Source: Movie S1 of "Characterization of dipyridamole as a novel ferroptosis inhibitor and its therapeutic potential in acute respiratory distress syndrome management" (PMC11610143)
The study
The authors screen FDA-approved drugs for effects on ferroptosis, an iron-dependent form of cell death, in lung epithelial and endothelial cells. They follow up one drug, dipyridamole, in cell lines, mouse models of acute respiratory distress syndrome, human airway organoids and a small patient trial.

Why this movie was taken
It is part of the basic description of the human airway organoids, before the drug experiments. The organoids were grown in Matrigel with lung organoid medium, from normal lung tissue next to tumours of patients having surgery for non-small cell lung cancer. The text cites the movie where the organoids are established, so they are presumably untreated, but the caption says only "Supplementary movie". Single panel, apparently transmitted light (brightfield) with a colour camera; no fluorescent marker is mentioned, so the colours report no label. The large round object is presumably an organoid. There are 150 frames; frame interval, duration, magnification and scale are not given, and no clock or scale bar is visible.

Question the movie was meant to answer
What activity, if any, can be seen in a living airway organoid, and where in it?

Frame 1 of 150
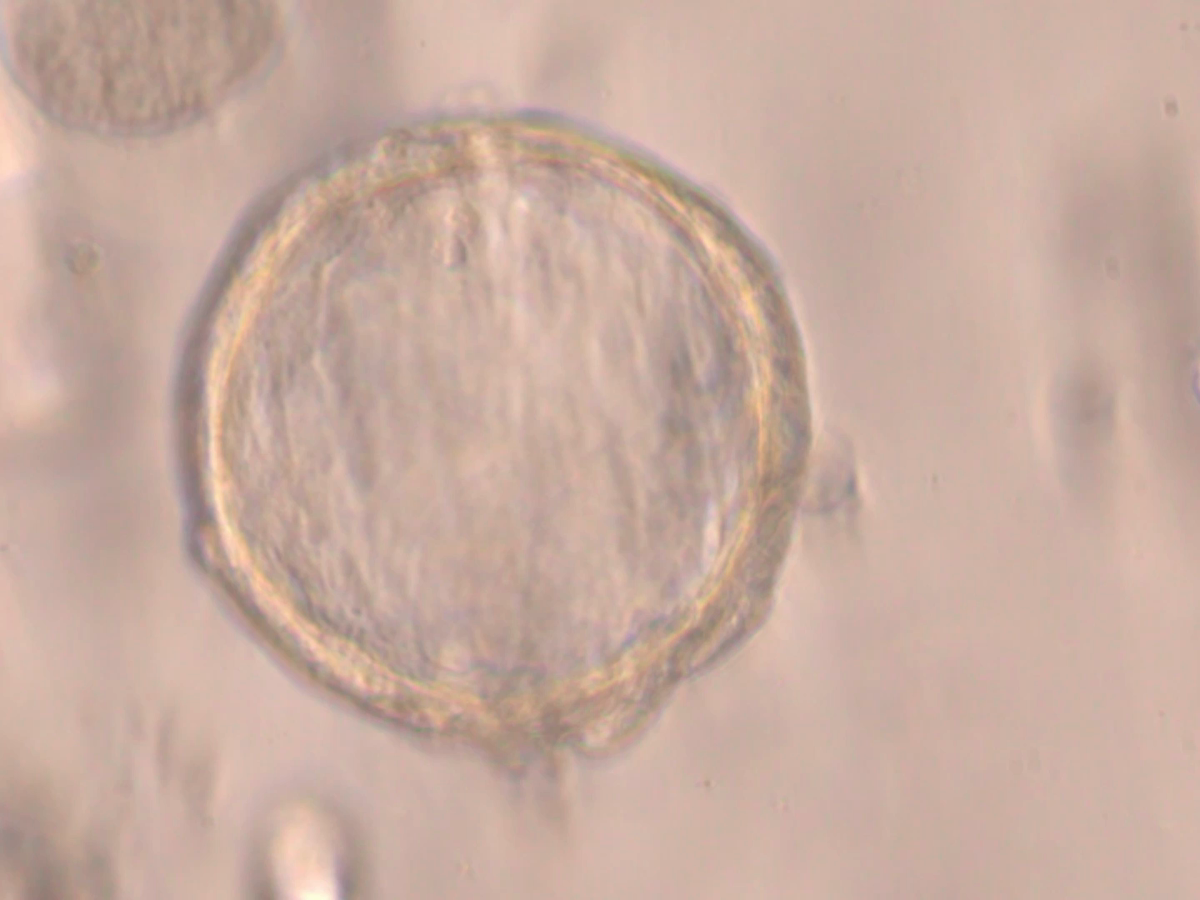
Epithelial cells from adult human airway have built a hollow cyst here, a continuous wall enclosing a fluid-filled lumen. In other airway organoids grown in Matrigel, basal stem cells sit against the gel and renew the wall, while secretory cells release mucus and proteins and multiciliated cells beat their cilia, both on the apical side facing the lumen. Tight junctions seal the wall, and ion transport draws water inward, which probably inflates the cyst. If this organoid has that polarity, beating should appear at the inner edge of the wall and might stir the lumen contents; the movie can test this without a label, because contrast comes only from how cells and material refract and absorb light.

At the start the organoid looks intact and well inflated: its rim is nearly circular and unbroken, thin compared with the lumen, as expected of an epithelium under outward fluid pressure. Small bulges and attached material interrupt the outer contour in a few places, possibly local thickenings, buds or shed cells. Faint streaky texture overlies the lumen; it could be mucus and debris inside, or the out-of-focus cell layer above or below. A single frame cannot show whether cilia are present or beating.

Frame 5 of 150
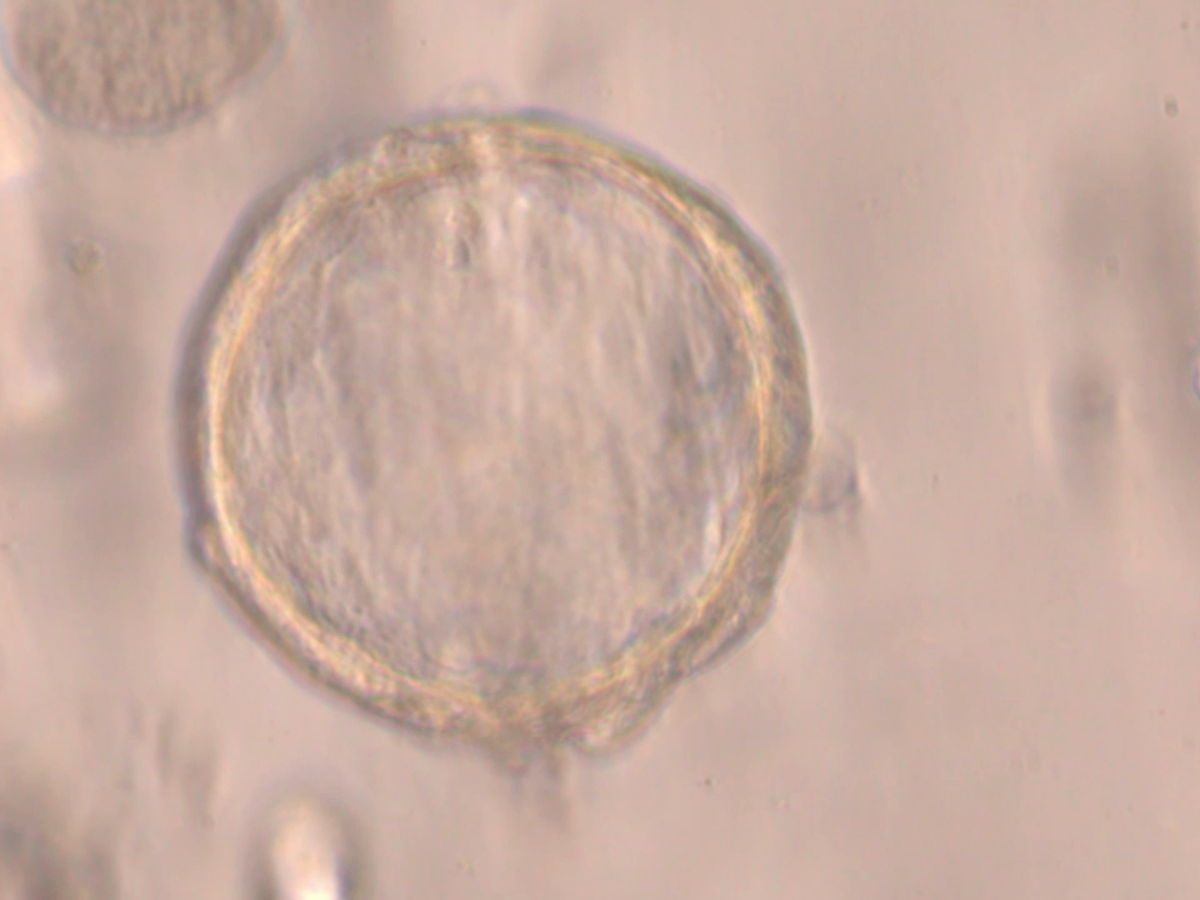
The epithelium is already active over these five frames: small patches on its lumen side flicker in place, almost certainly because multiciliated cells are beating there. The clearest is on the inner edge of the upper wall, where a dark fringe of short projections changes its slant between images. Beside it, the small body beneath the upper wall jumps away from its first position in frame 2, returns in frame 3 and jumps again by frame 5, while the wall next to it holds still.

The whole organoid also shifts slightly sideways, but the gel shares that movement, so it is not made by the cells. The flicker remains once the shared shift is allowed for, and the gel and neighbouring organoid do not show it.

The streaks across the lumen keep their arrangement, so no strong bulk flow carries them. In other work human bronchial cilia beat about 11 times a second (PMC8469815). With the frame rate unknown, such strokes are probably undersampled, so the beat appears as jumps between positions.

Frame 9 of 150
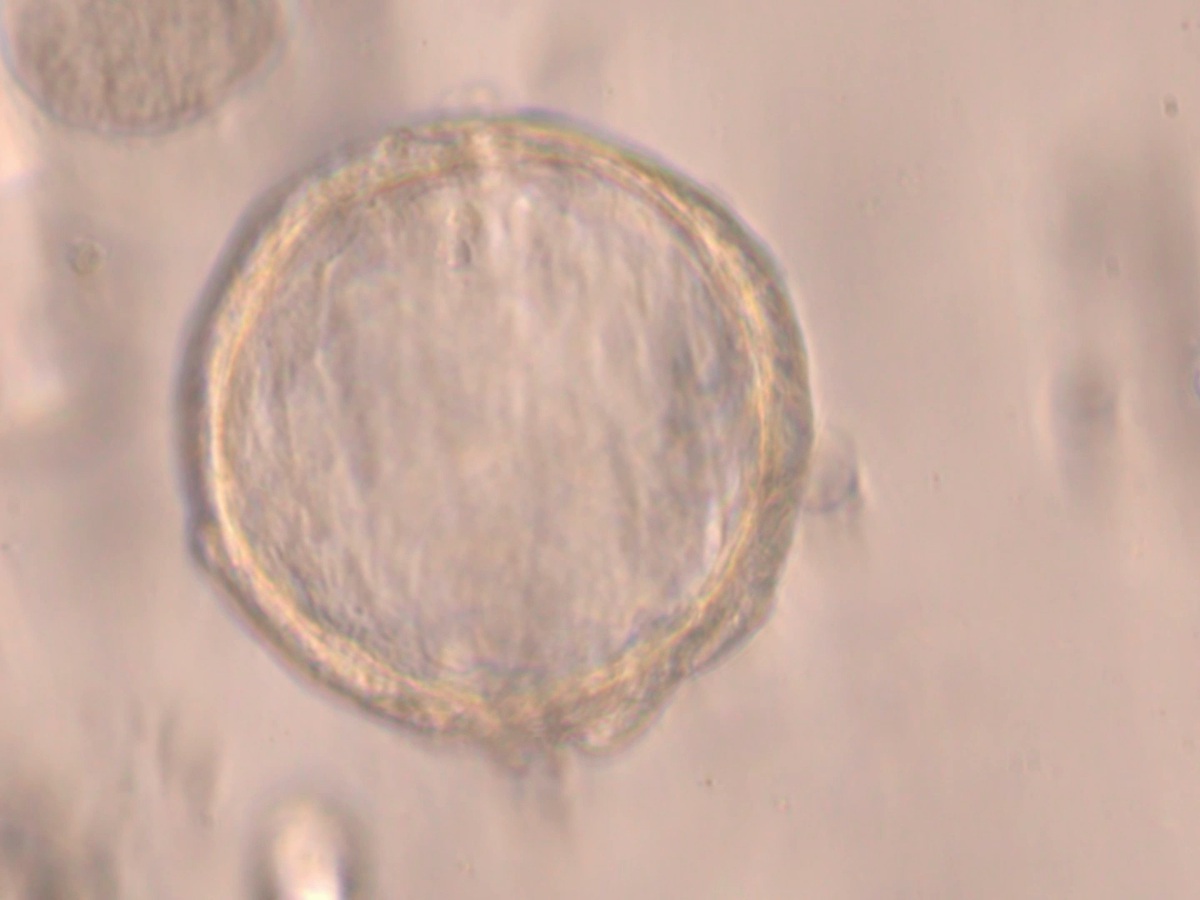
The organoid's cilia keep beating in place. The small body beneath the upper wall rocks back in frame 7 and forward again by frame 9, repeating the two positions it took in the first frames, and the fringe on the wall beside it keeps changing its slant. A free particle jittering by diffusion would wander; a body that returns to the same two places is probably tethered and struck rhythmically by cilia. Weaker flicker also persists in a few patches farther around the lumen, near both flanks.

The wall keeps its outline and thickness, and its outer bulges neither grow nor retract. The small side-to-side displacement is shared with the neighbouring organoid and the gel, so it comes from the stage or the whole gel.

Just inside the wall, a thin, kinked line holds its shape and its distance from the epithelium. A free mucus strand in stirred fluid would be expected to bend or drift, so this is more probably a fold or cell border, though a strand stuck to the wall remains possible.

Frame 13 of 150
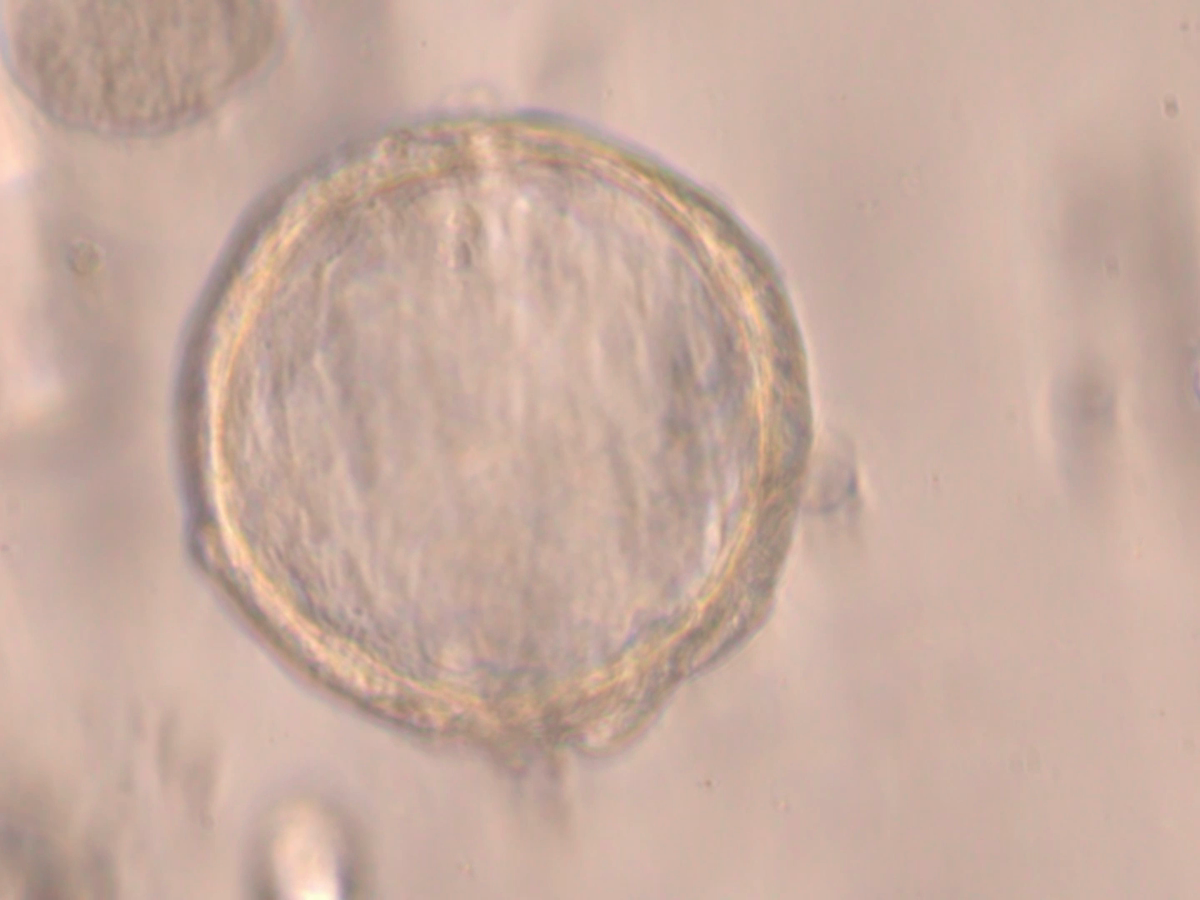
Ciliary activity continues but is unevenly spread around the epithelium. Beneath the upper wall the small body keeps rocking between two positions, and by frame 13 it swings a little farther than before, by a few hundredths of its own length. The fringe on the inner edge beside it goes on moving too.

The band of fine granular texture along part of the lower wall's inner edge is quiet by comparison. Its grains vary no more than the image does elsewhere, and none travels along the wall. These may be apical surfaces of cells without cilia, or mucus and debris held against them. Farther round the lower wall, another patch at the inner edge does flicker. The epithelium therefore probably mixes ciliated and non-ciliated stretches, as an airway lining with secretory and basal cells would.

The outline and wall thickness do not change, and the outer bump neither rounds up, detaches nor retracts, so there is no sign of extrusion or budding on this timescale. The slight sideways displacement is again shared with the gel.

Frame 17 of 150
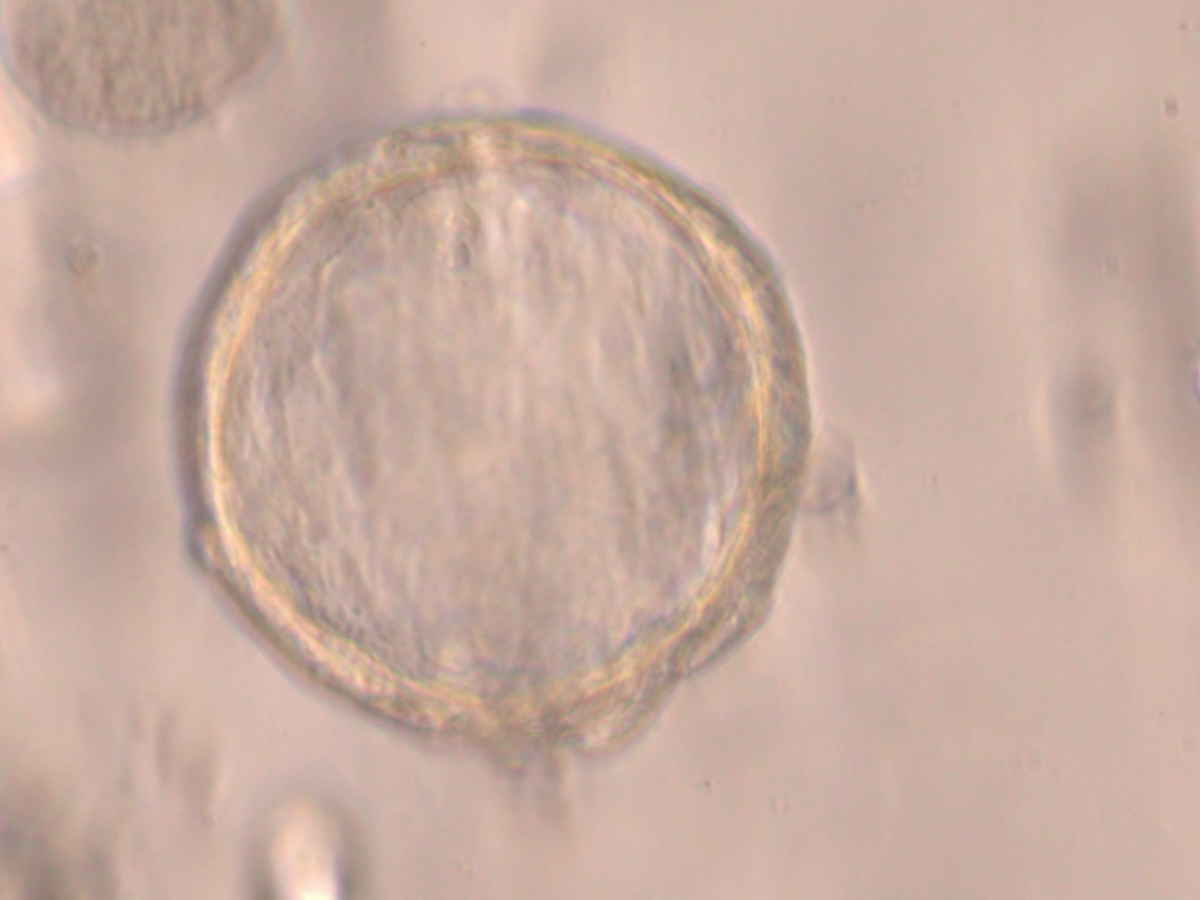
The cilia beneath the upper wall keep up their beat: the small body rocks back and forth again, among its widest swings so far, and the fringe beside it keeps changing its slant. The brief sideways displacement partway through is different, moving wall, lumen texture and gel together.

A few tiny round grains just inside the lower wall test how far this activity reaches. They keep their places relative to the epithelium and to one another, with no jitter of their own. In air-liquid cultures of human bronchial epithelium, cilia can drive mucus at around 200 micrometres per second (PMC5799192), so grains free in thin fluid beside such cells should circulate or shake. These are probably held in mucus, attached to the apical surface or lying inside cells, and the cells next to them are probably not ciliated.

The beating is therefore local. It shakes nearby material under the upper wall without stirring the lumen as a whole. The epithelium stays inflated, with no thinning, leak or contraction.

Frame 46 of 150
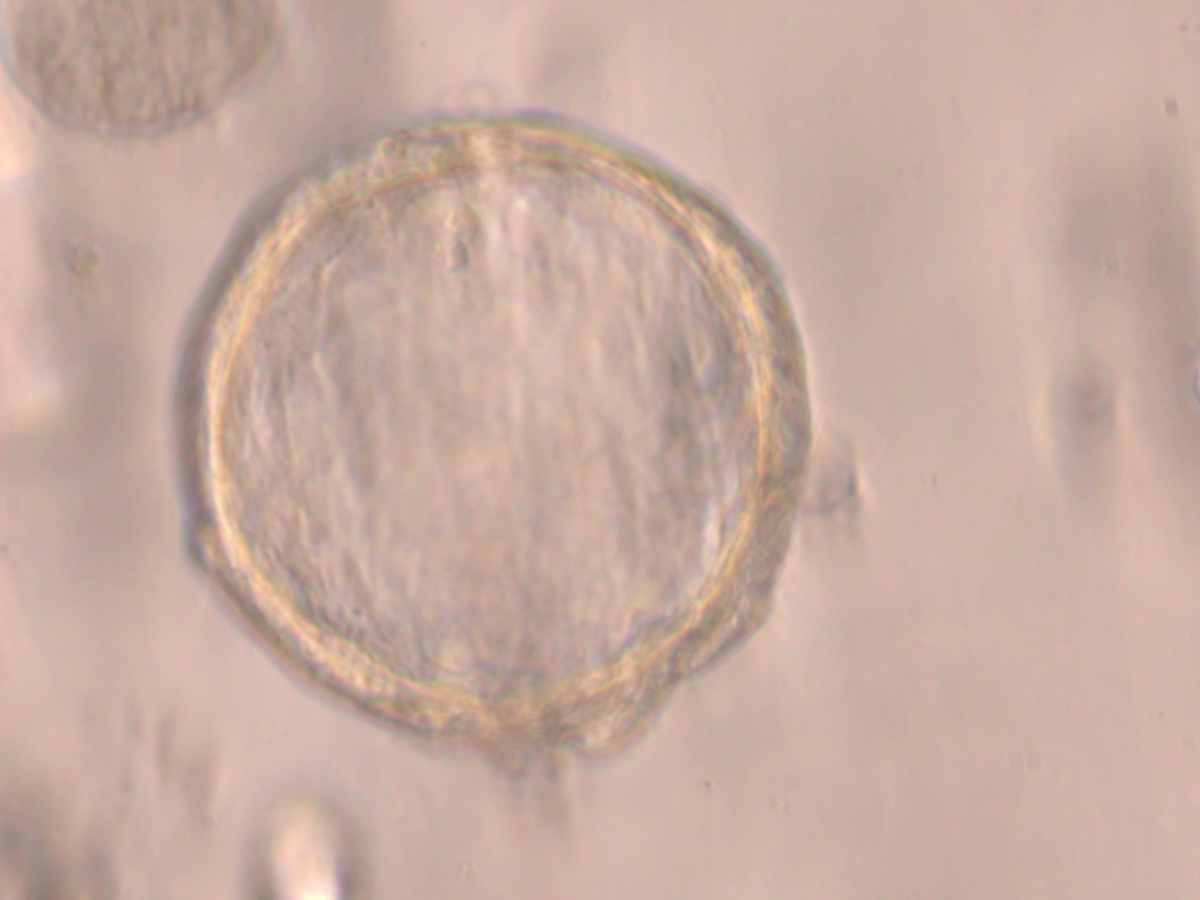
The organoid beats its cilia at several fixed sites while holding its shape. The upper-wall fringe and patches near both flanks flicker throughout. The small body beneath the upper wall rocks strongly at first, almost stops around frames 27-36, then rocks again. Its mean place also begins to creep relative to the wall. The pause need not mean that the cilia stopped: if the beat drifts close to a multiple of the camera rate, successive images catch nearly the same phase and the motion appears to shrink.

The flicker lies on the lumen side of the wall and none is found along its outer face. This supports inward-facing apical surfaces, the usual arrangement in Matrigel (PMC10762242). The organoid does not rotate, since its outer bulges stay at the same points on the rim.

No current carries the grains inside the lower wall or the lumen streaks, so this material is probably anchored to cells or held in stiff mucus. The epithelium stays sealed and inflated, with no net swelling, shrinkage or remodelling.

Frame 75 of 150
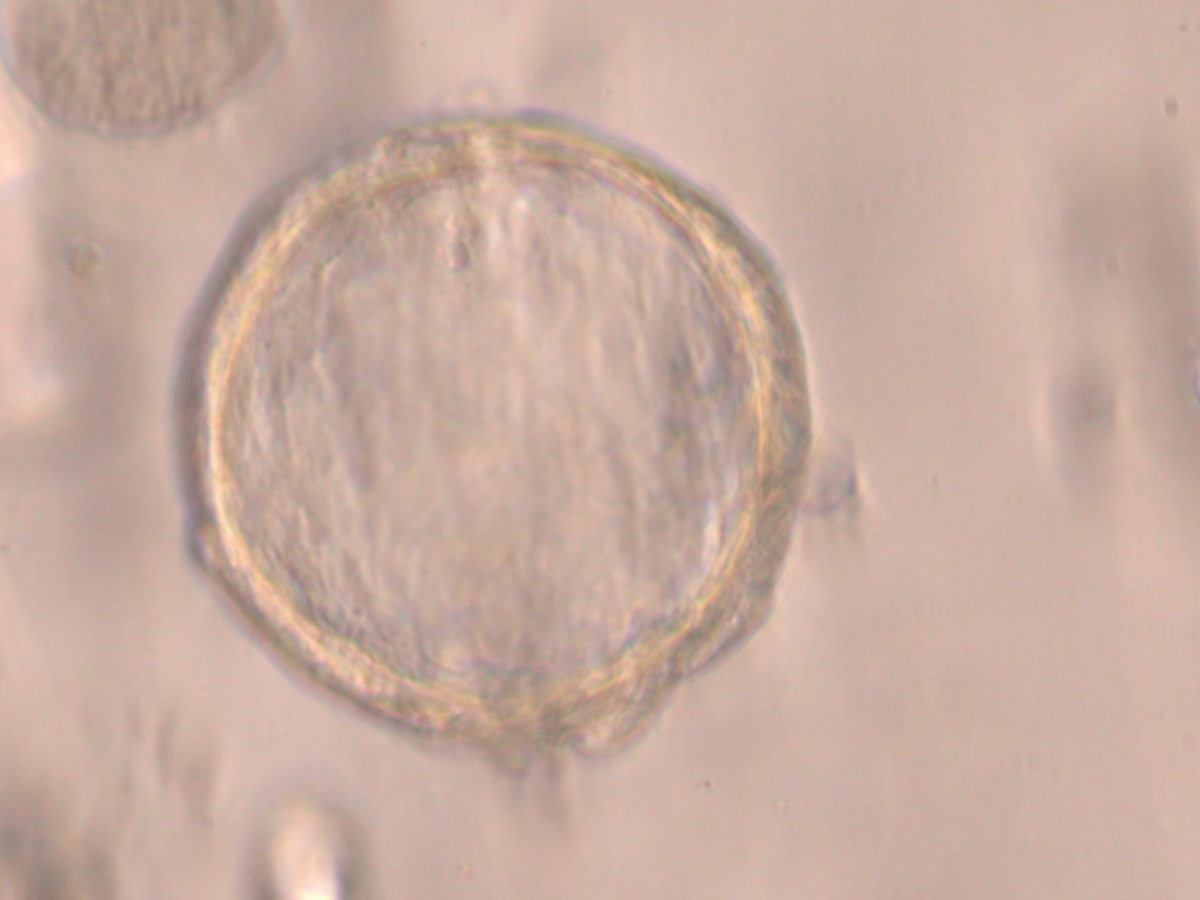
Two beating sites now behave differently, which shows that each has its own rhythm. The small body beneath the upper wall rocks at first but is almost still by about frames 63-74. Over the same frames the fringe on the neighbouring inner edge swings strongly: a dark tuft projecting into the lumen points one way in one image and another way in the next. A tuft of this kind, rooted in the wall and changing its slant, is what bundled cilia on one or a few multiciliated cells would look like in transmitted light. Vibration or a focus change would alter both sites together.

The body has also crept slightly relative to the wall, so it is loosely held rather than fixed in the cell layer. It may be a shed cell or mucus clump resting against cilia.

The epithelium encloses the same lumen with no net change in wall thickness or outer contour. The grains inside the lower wall and the kinked line keep their places, so local beating is not carrying this material along.

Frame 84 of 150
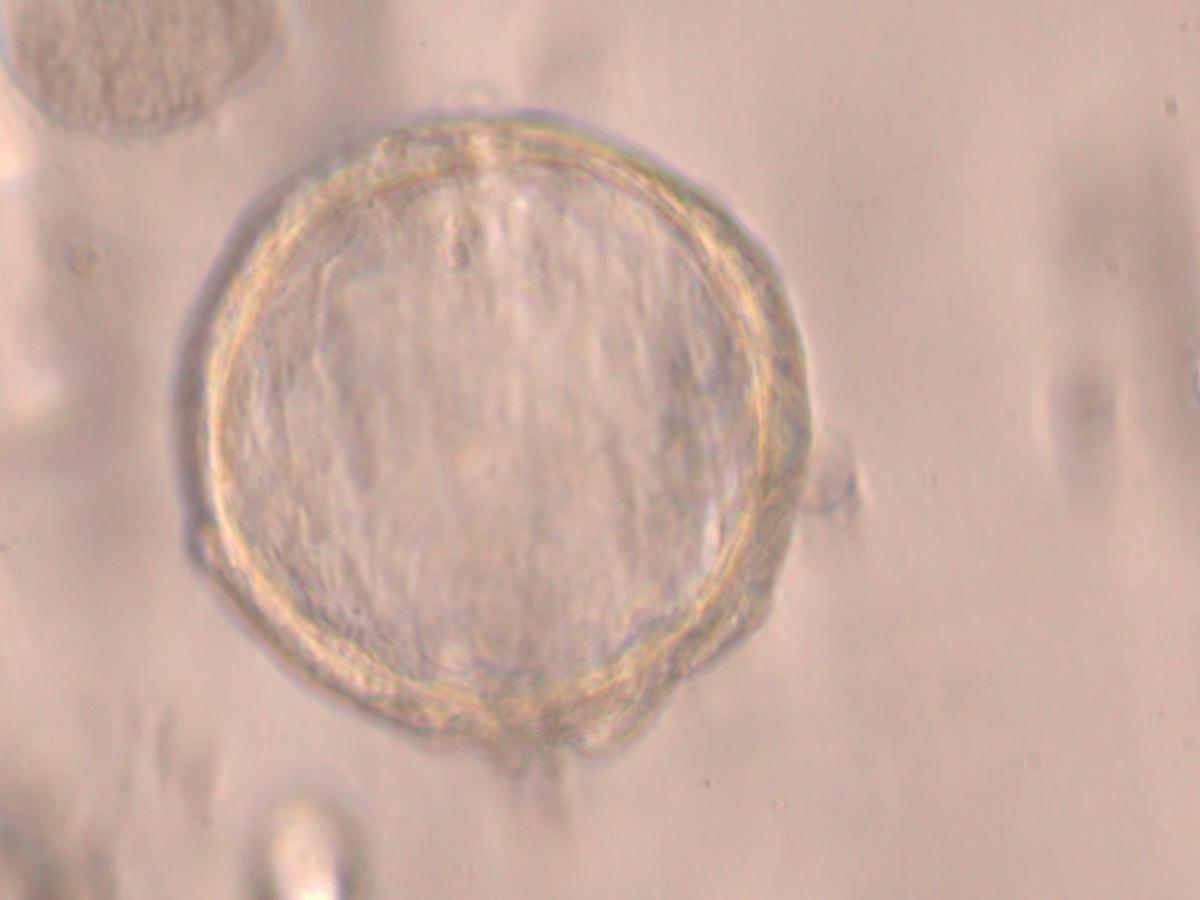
The cilia keep beating over this short stretch, with the strongest signs still on the lumen side of the upper wall. The tuft on its inner edge continues to change its slant between images. The small body beside it resumes a slight rocking, and the faint material just beyond the body, farther into the lumen, flickers more strongly than before. A patch on one flank alternates regularly as well. The gel and the neighbouring organoid show none of this, so illumination and camera noise are poor explanations.

The material around the small body is probably mucus or debris shaken by the same cilia, but unlabelled frames cannot separate it from ciliated cells seen face-on in the layer above or below.

The kinked line inside the wall keeps its bend and its distance from the cells, which again fits a fold, a cell border or adherent mucus. The epithelium holds the same inflated shape and wall thickness.

